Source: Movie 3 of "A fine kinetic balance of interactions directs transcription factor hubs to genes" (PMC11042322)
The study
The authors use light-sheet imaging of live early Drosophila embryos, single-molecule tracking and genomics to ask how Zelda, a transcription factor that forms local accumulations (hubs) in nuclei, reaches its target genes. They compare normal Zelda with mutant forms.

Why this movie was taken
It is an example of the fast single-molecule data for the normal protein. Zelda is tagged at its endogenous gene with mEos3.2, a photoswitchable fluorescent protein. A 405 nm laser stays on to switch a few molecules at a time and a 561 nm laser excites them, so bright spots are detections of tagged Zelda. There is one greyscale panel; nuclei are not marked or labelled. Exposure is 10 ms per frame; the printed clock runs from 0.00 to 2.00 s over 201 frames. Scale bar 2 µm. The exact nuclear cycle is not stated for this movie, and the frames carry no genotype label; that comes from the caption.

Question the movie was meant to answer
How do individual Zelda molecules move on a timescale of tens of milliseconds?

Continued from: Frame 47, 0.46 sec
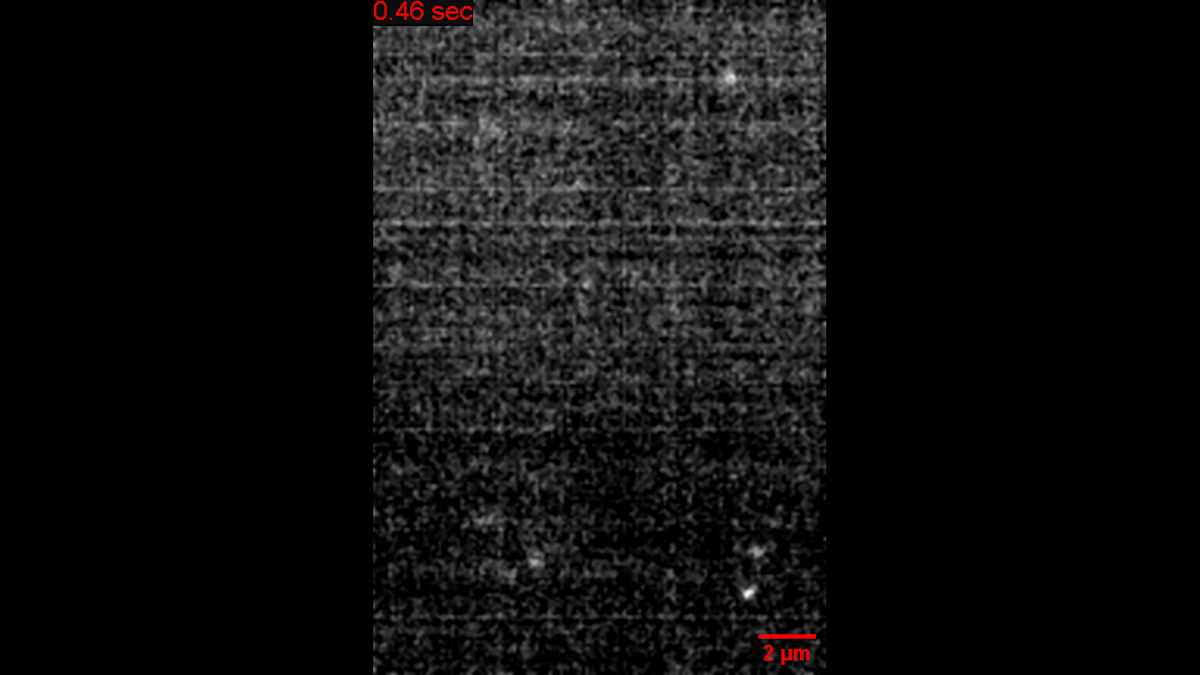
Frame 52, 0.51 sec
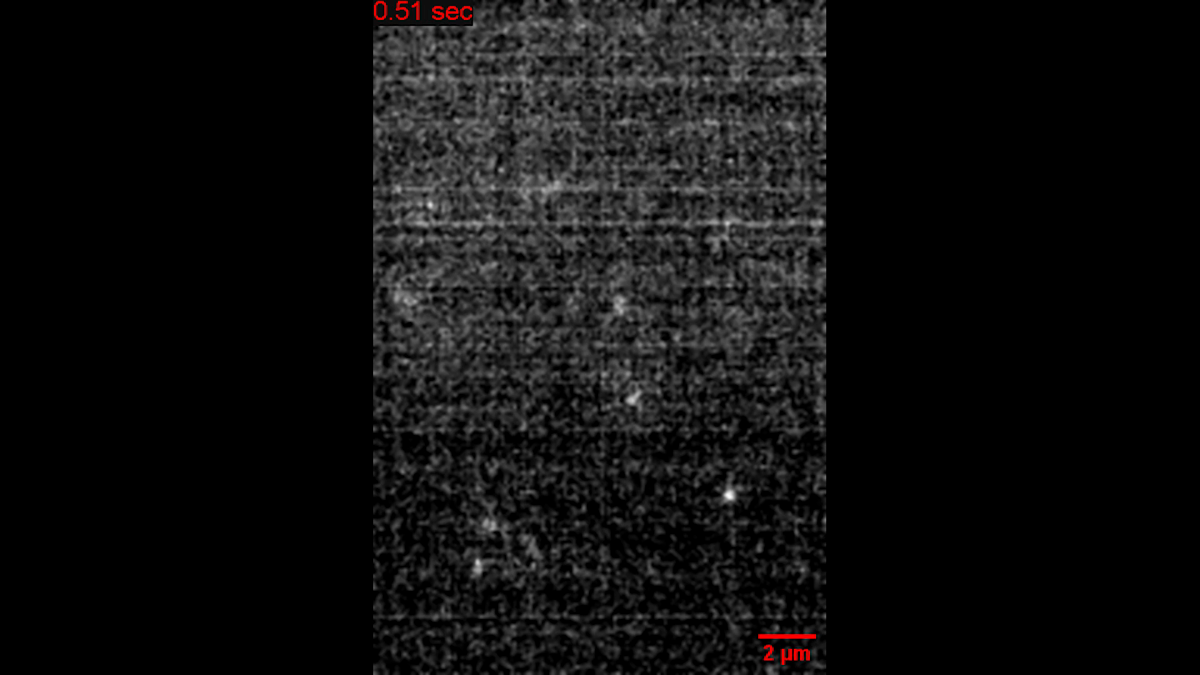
Zelda's bound-like state extends in one molecule at lower right: having crept earlier, it now holds within about 0.1 µm from 0.46 to 0.49 s, bright throughout, as expected if it rides on chromatin. It vanishes at full brightness by 0.50 s, so bleaching or blinking is likely. The molecule lighting up 3.5 µm away is probably another Zelda, since free diffusion would rarely carry a protein that far in 10 ms.

At lower left, the confined Zelda stays within about 0.15 µm until 0.48 s, then gives way to faint, spread signal, perhaps release into faster motion. Signal from its creeping neighbour recurs within about 0.4 µm after nearly fading.

Near the centre, one Zelda holds within 0.15 µm from 0.49 to 0.51 s. A second, 1.2 µm away, is seen for one exposure; such brief proximity does not show a hub. Below them, a diffuse patch gives way to a compact spot about 0.9 µm away, possibly one searching molecule slowing down. At the left edge, another drifts about 0.8 µm in 20 ms while remaining blurred, probably searching.

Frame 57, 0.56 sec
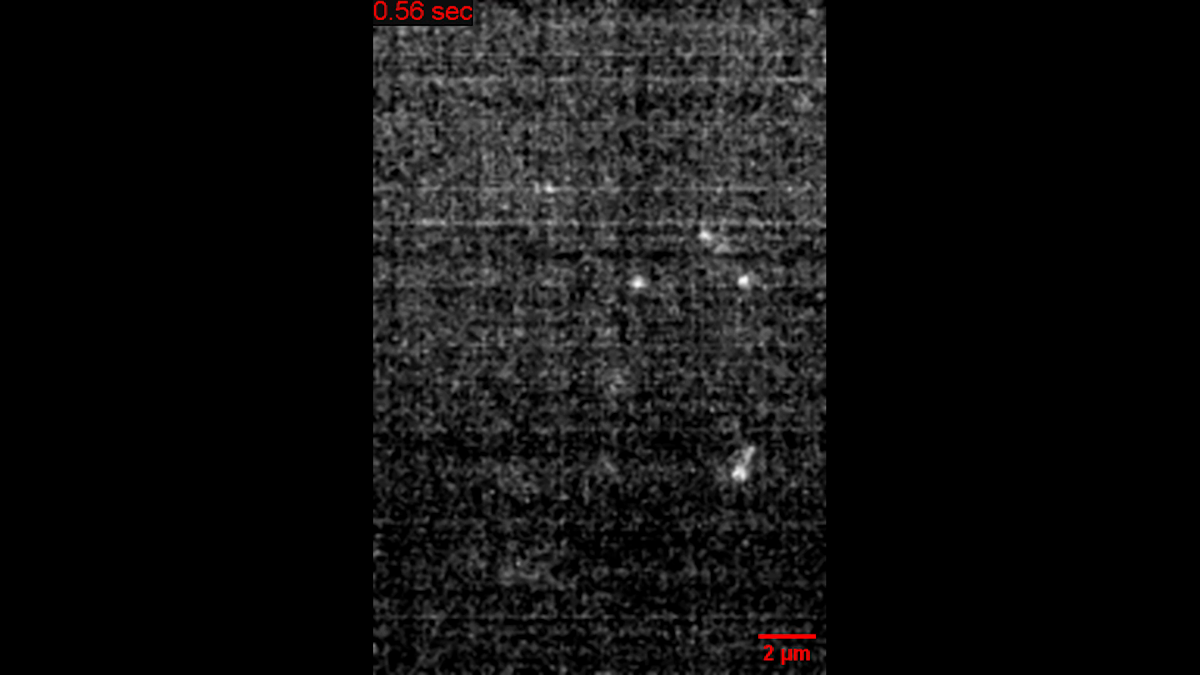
Zelda again alternates between pausing and searching, most clearly in the central molecule. After holding still until 0.51 s, it takes two steps of 0.4 to 0.5 µm, spreads over about 1 µm at 0.54 s, then sits compact and bright within 0.1 µm for two exposures. If this is one protein, it probably left one chromatin contact and slowed at another about 1 µm away.

The lower-right Zelda creeps about 0.9 µm in 50 ms by uneven steps, too far for chromatin motion alone; its 1 µm extension at 0.56 s could be a faster excursion or a second molecule. The lower-left one stays within about 0.3 µm until 0.55 s, then is lost, making it the slowest of the longer-lived molecules.

I suggested the compact spot below the centre might be a searcher slowing down, but it quickly smears into haze, so any pause was brief. Two newly bright Zelda molecules at right remain too short-lived to classify.

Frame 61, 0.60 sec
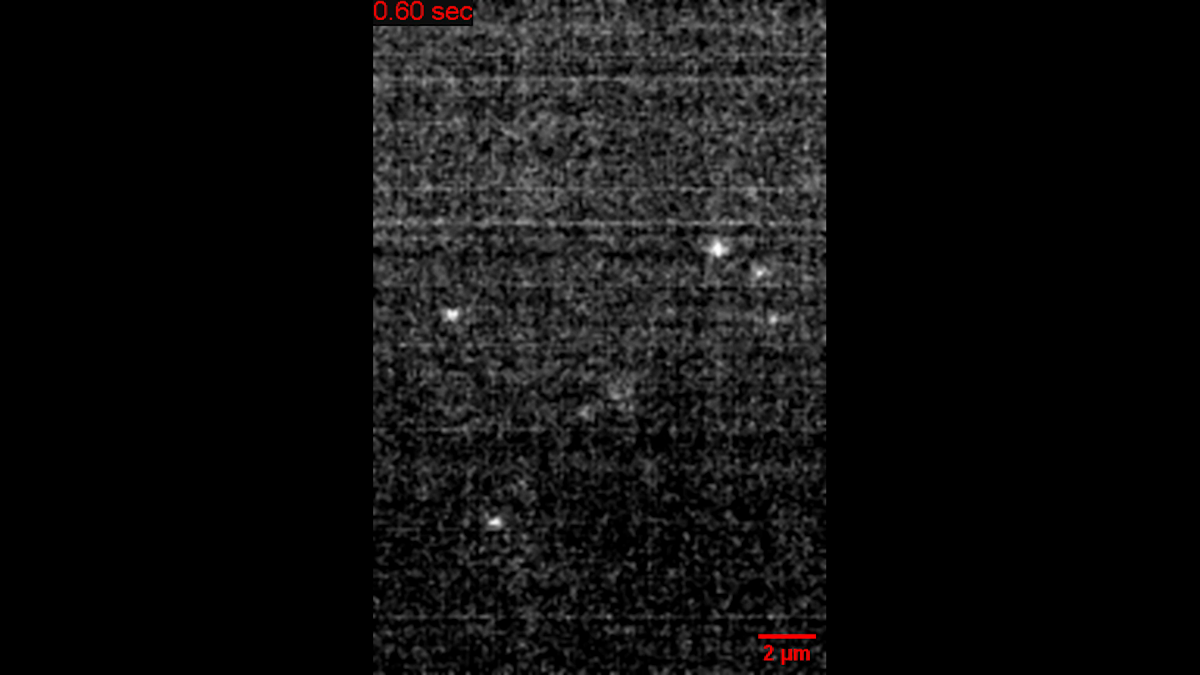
Zelda is again both fixed and searching, and one blurred molecule now proves slower than I thought. On the left, Zelda signal returns at 0.57 s within about 0.15 µm of the place last occupied at 0.44 s, and near 0.30 s before that, and holds within about 0.15 µm to 0.60 s. Such exact returns after about 100 ms of darkness fit a chromatin-bound Zelda whose tag blinks, or successive molecules using one site; a chance new conversion there is less likely. Another at lower left holds within about 0.1 µm from 0.58 s, probably bound, though the run is short.

In the right-hand pair, the lower molecule holds through 0.58 s, then moves about 0.2 and 0.4 µm while dimming, perhaps released. The upper one, within about 0.4 µm since 0.57 s, brightens. Their separation widens from about 1.1 to 1.7 µm, so they are not tethered, although an identity swap is possible.

The lower-right Zelda's main spot is gone at 0.57 s; fainter signal continues beyond the extension, favouring one molecule escaping.

I read the haze below the centre as a brief pause ending, but it stays within about 0.4 µm through 0.60 s, so a slow, out-of-focus Zelda is likelier than a fast one.

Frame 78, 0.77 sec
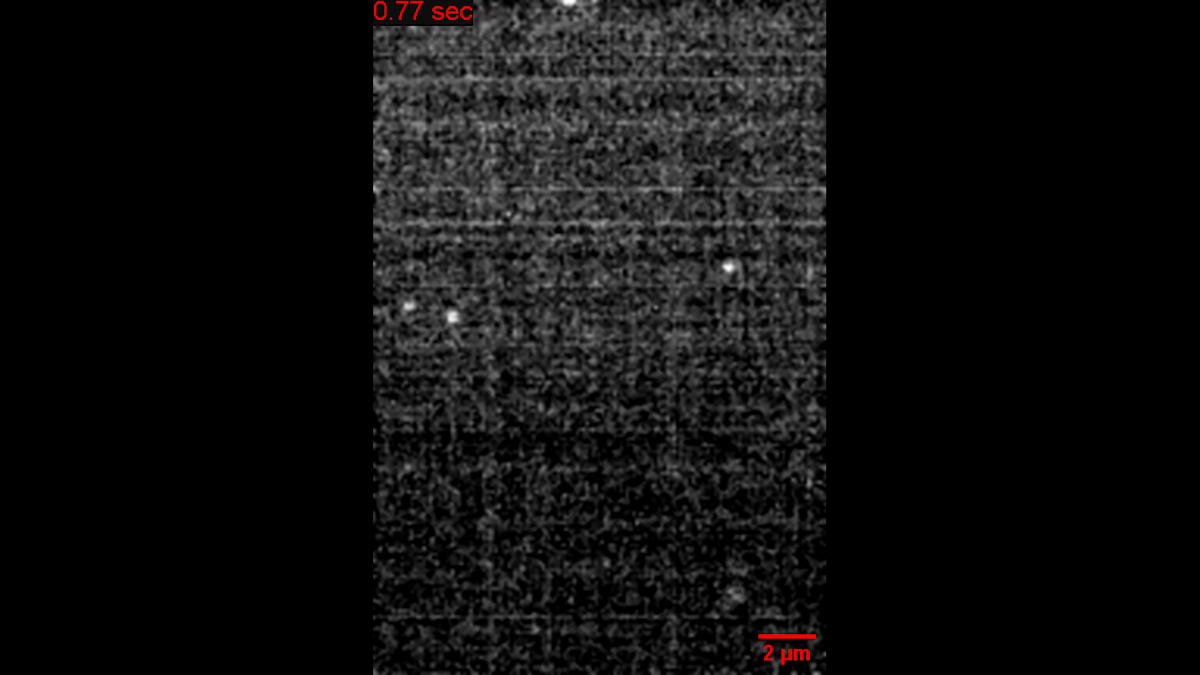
Zelda now gives its clearest bound-like behaviour so far: the molecule on the left has kept within about 0.15 µm since 0.57 s, roughly 200 ms. It dims at 0.63 and 0.74 s but recovers in place, so it probably stays on chromatin while its fluorescence or focal height varies, although a brief unseen excursion is possible. A second Zelda appears about 1.5 µm away, too far to imply a shared hub.

In the right-hand pair, I suggested the dimming lower molecule was being released. It more likely slowed again, since a bright spot is about 0.6 µm away at 0.63 s and stays nearby until 0.68 s. The upper one shifts about 0.5 µm, holds to 0.66 s and is lost; the spot 0.4 µm away at 0.77 s could be its return or another Zelda.

The lower-left molecule I called probably bound blurs, then sharpens about 0.5 µm away, which weakens that reading. Near the centre, signals lie 1.0 to 1.5 µm apart over 20 to 30 ms, perhaps one searching Zelda, perhaps several.

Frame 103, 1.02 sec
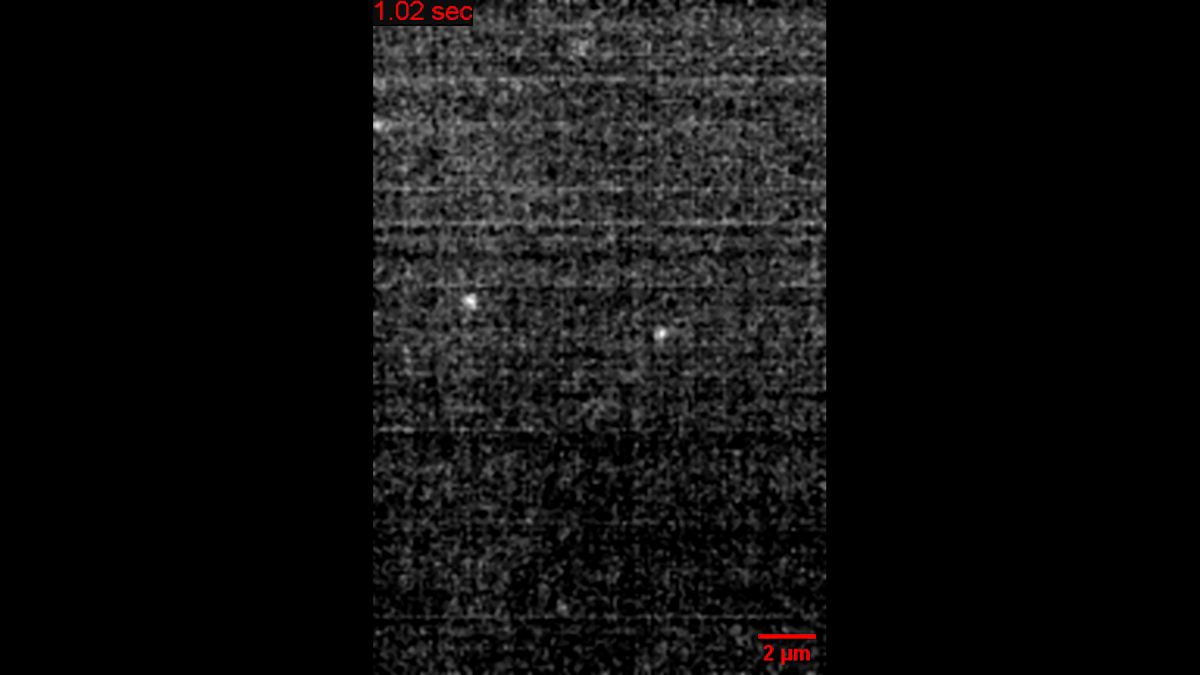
Zelda keeps alternating between local confinement and wider search, and one molecule at right shows the cycle in consecutive exposures. It barely moves from 0.87 to 0.88 s, takes steps of 0.3 and 0.5 µm, holds within about 0.1 µm from 0.91 to 0.93 s, then steps about 0.4 to 0.5 µm twice more, as expected for a searcher that briefly meets chromatin. Another at lower right creeps 0.1 to 0.4 µm per exposure, over 1 µm in about 100 ms. The bright right-hand Zelda of 0.77 s is not fixed: it steps 0.2 to 0.5 µm back and forth to 0.81 s, elongated in some exposures, before fading.

Of the two left-hand molecules, the outer stays within about 0.2 µm to 0.86 s, as expected on chromatin. The inner gives way to a spot about 1.2 µm away; signal then recurs within about 0.3 µm of one site from 0.90 to 1.02 s. A blinking, slow Zelda would do this, but so would successive molecules visiting a shared site or hub.

Upper left of centre, signal persists in nearly every exposure from 0.79 to 0.97 s within about 0.7 µm, confined but not fixed. The central Zelda takes 0.3 to 0.4 µm steps, then, if it is the same one, holds within about 0.3 µm from 0.94 to 0.98 s. Three spots within about 1 µm near the bottom at 0.90 s are too transient to establish a hub.

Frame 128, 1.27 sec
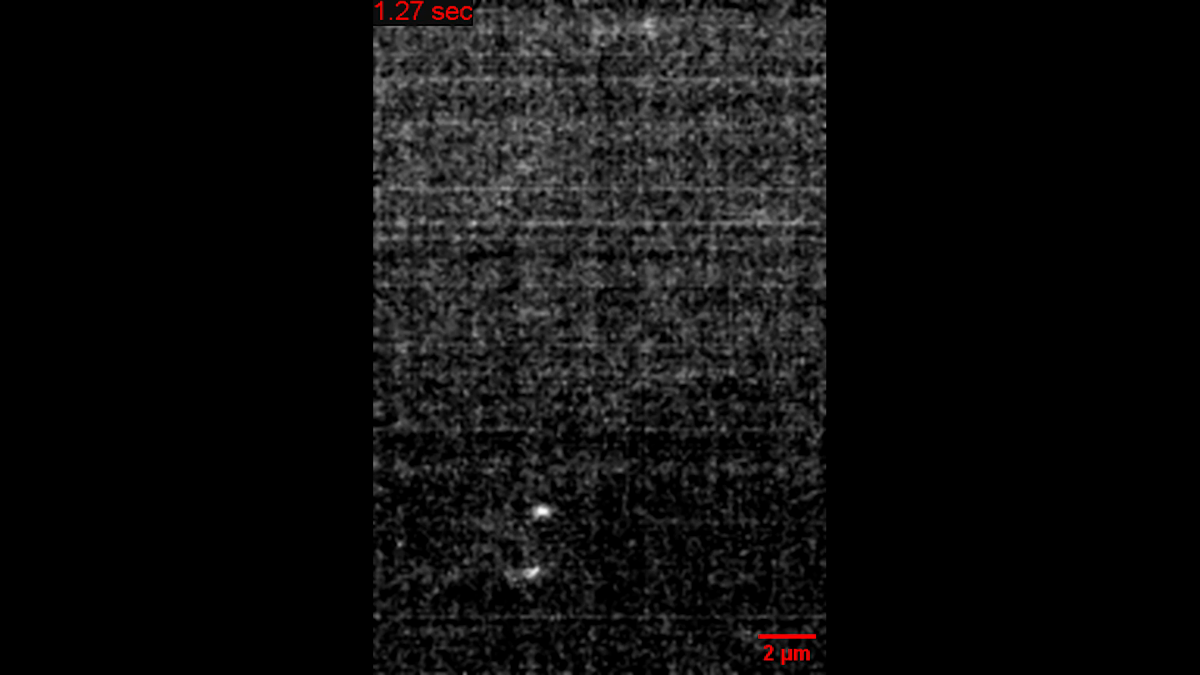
Zelda's longest-lasting local signal now probably gives way to motion, while another molecule wanders in full view. On the left, signal returns within about 0.1 µm of one site from 1.02 to 1.14 s, in about half the exposures, so the recurrence there spans about 240 ms. One blinking, chromatin-bound Zelda fits this tight return better than loose wandering, although successive molecules using one site remain possible. By 1.19 s only faint signal about 0.5 µm away remains, perhaps that Zelda released, perhaps another.

Near the bottom, one Zelda stays visible in every exposure from 1.12 to 1.23 s. It moves 0.1 to 0.6 µm per exposure over about 1 µm, slowing to within about 0.2 µm from 1.18 to 1.21 s, as expected for local search with brief contacts. A neighbour about 2 µm away steps about 0.3 µm at a time from 1.20 s, holds within about 0.15 µm from 1.23 to 1.25 s, then shifts about 0.3 µm by 1.27 s. At 1.23 s several Zelda signals lie within about 4 µm, spread too widely for a single hub and more likely sharing a nucleus.

By 1.27 s two dominate, 2 µm apart; the lower has a faint tail, as expected if it moved during the exposure, or if two molecules overlap. Blurred patches upper left probably mark diffusing or out-of-focus Zelda.

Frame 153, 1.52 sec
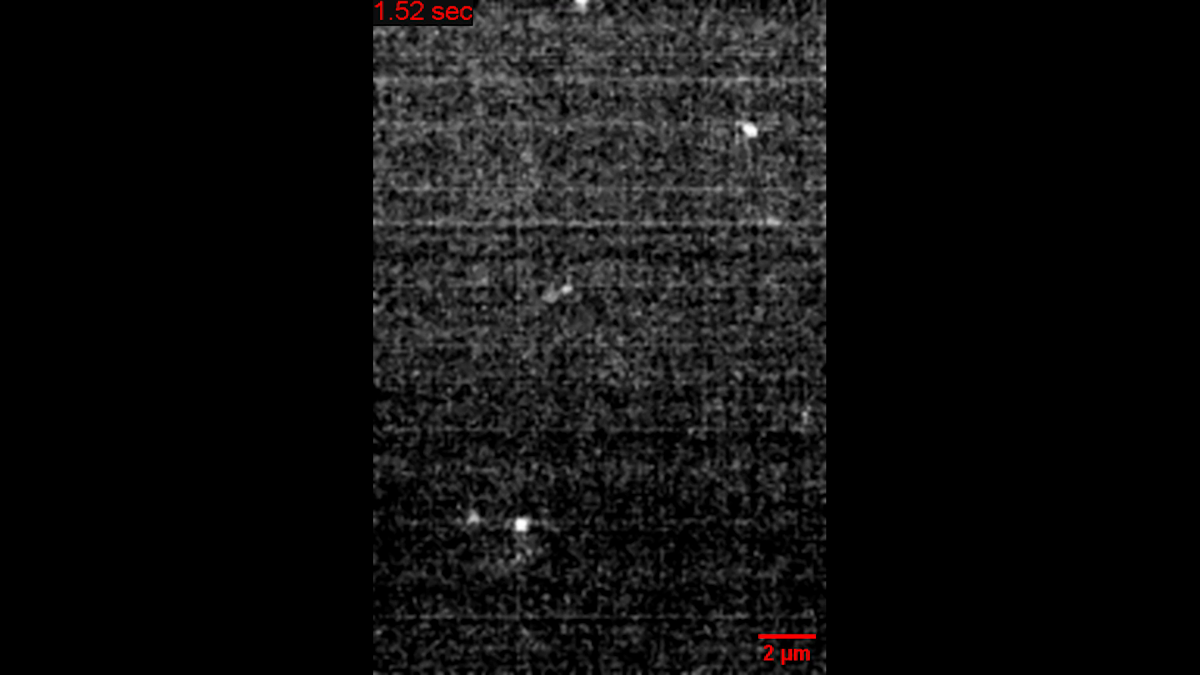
Zelda searches locally near the bottom, probably within one nucleus, while one molecule nearly stays put. The lower of the two dominant molecules is seen in almost every exposure from 1.27 to 1.48 s: it drifts about 0.4 µm, holds within about 0.2 µm from 1.35 to 1.43 s, then lies about 0.4 µm away and holds again to 1.48 s, ending as faint signal. Short contacts joined by a hop would do this; two molecules in turn would look similar.

The upper one creeps 0.1 to 0.3 µm per exposure from 1.33 to 1.37 s, then holds within about 0.2 µm to 1.40 s, bright throughout, and vanishes at full brightness as another lights up almost 2 µm away. Bleaching or blinking probably ended it, since a jump that long in 10 ms would be rare. A third Zelda, not the lower one, holds within about 0.1 µm from 1.30 to 1.32 s only 0.6 to 0.8 µm from the upper; three exposures together do not indicate a stable hub.

From 1.48 s another walks 0.2 to 0.4 µm per exposure to become the brightest spot at 1.52 s, while its neighbour roams on the left, as expected for searching. By then a compact Zelda at upper right and a faint double spot near the centre are too new to classify.

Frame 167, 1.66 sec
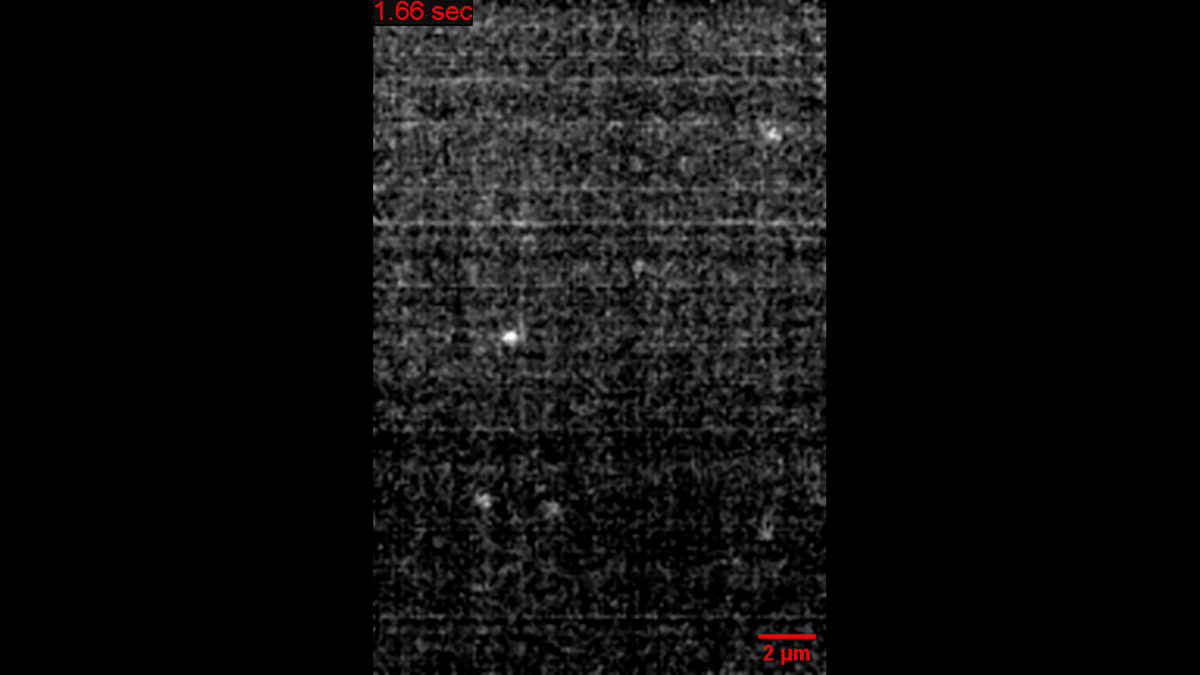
Zelda goes on exploring the same few micrometres near the bottom, while a newly detected molecule on the left gives a clean hold. That Zelda, below and to the left of the earlier double spot, is bright when first seen at 1.62 s and stays within about 0.15 µm in every exposure to 1.66 s, as expected if it rides on chromatin, though 40 ms cannot set a lifetime.

Near the bottom, if the left-hand signal is one molecule, it moves up to about 0.6 to 0.7 µm per exposure until 1.58 s, then stays within about 0.1 µm to 1.61 s, as a short chromatin contact would. About 1 µm away, the brightest spot of 1.52 s gives way to haze from 1.54 s, yet signal returns near that site from 1.60 s and holds within about 0.2 µm from 1.62 to 1.64 s; by 1.65 s the brightest signal lies about 1.2 µm away. One molecule may have returned and left again, or others may be visiting; such visits cannot establish a hub.

The upper-right Zelda, too new to classify before, is probably slow but not fixed: signal recurs with gaps and shifts about 0.8 µm over 140 ms. The central double spot spreads into a patch by 1.54 s and is lost, perhaps into faster diffusion.

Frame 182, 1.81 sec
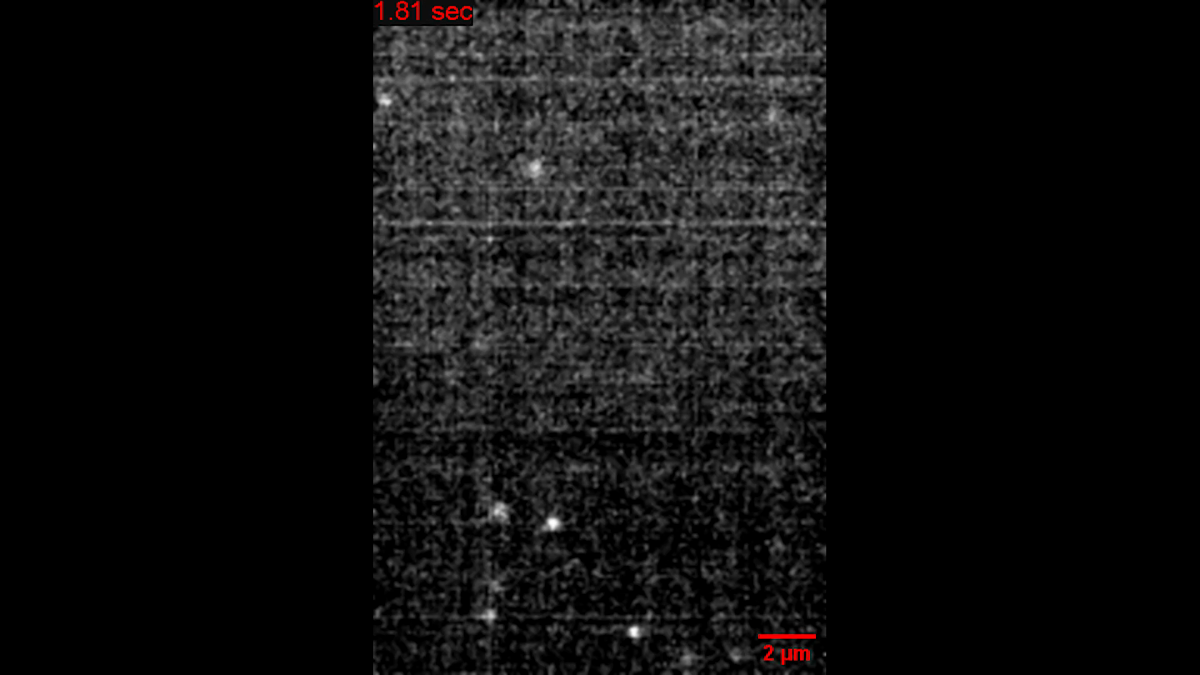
Zelda's clearest hold in this stretch is at lower left, where one molecule stays bright and within about 0.15 µm in every exposure from 1.70 to 1.77 s, as expected for chromatin-bound protein. From 1.78 s it gives way to fainter signal 0.4 to 0.6 µm away, perhaps released into local search, perhaps replaced by others.

Near the bottom, a faint signal of 1.67 to 1.70 s returns brightly at 1.77 s and holds within about 0.15 µm to 1.81 s at almost the same place. One blinking, bound Zelda or successive visitors to one site would both fit. The compact Zelda first seen at 1.62 s holds to 1.68 s, nearly 70 ms in all, and is lost at 1.69 s without a visible step, so bleaching, blinking or loss of focus probably ended it.

A newly detected but faint molecule in the upper left may show switching: if it is a single protein, it recurs within about 0.1 µm from 1.74 to 1.76 s, lies about 0.7 µm away by 1.78 s, then stays near there to 1.81 s while brightening, as expected if it left one chromatin contact and soon met another. Two molecules lie about 0.5 to 0.7 µm from the pair of 1.66 s, but the gap between sightings leaves their identities open.

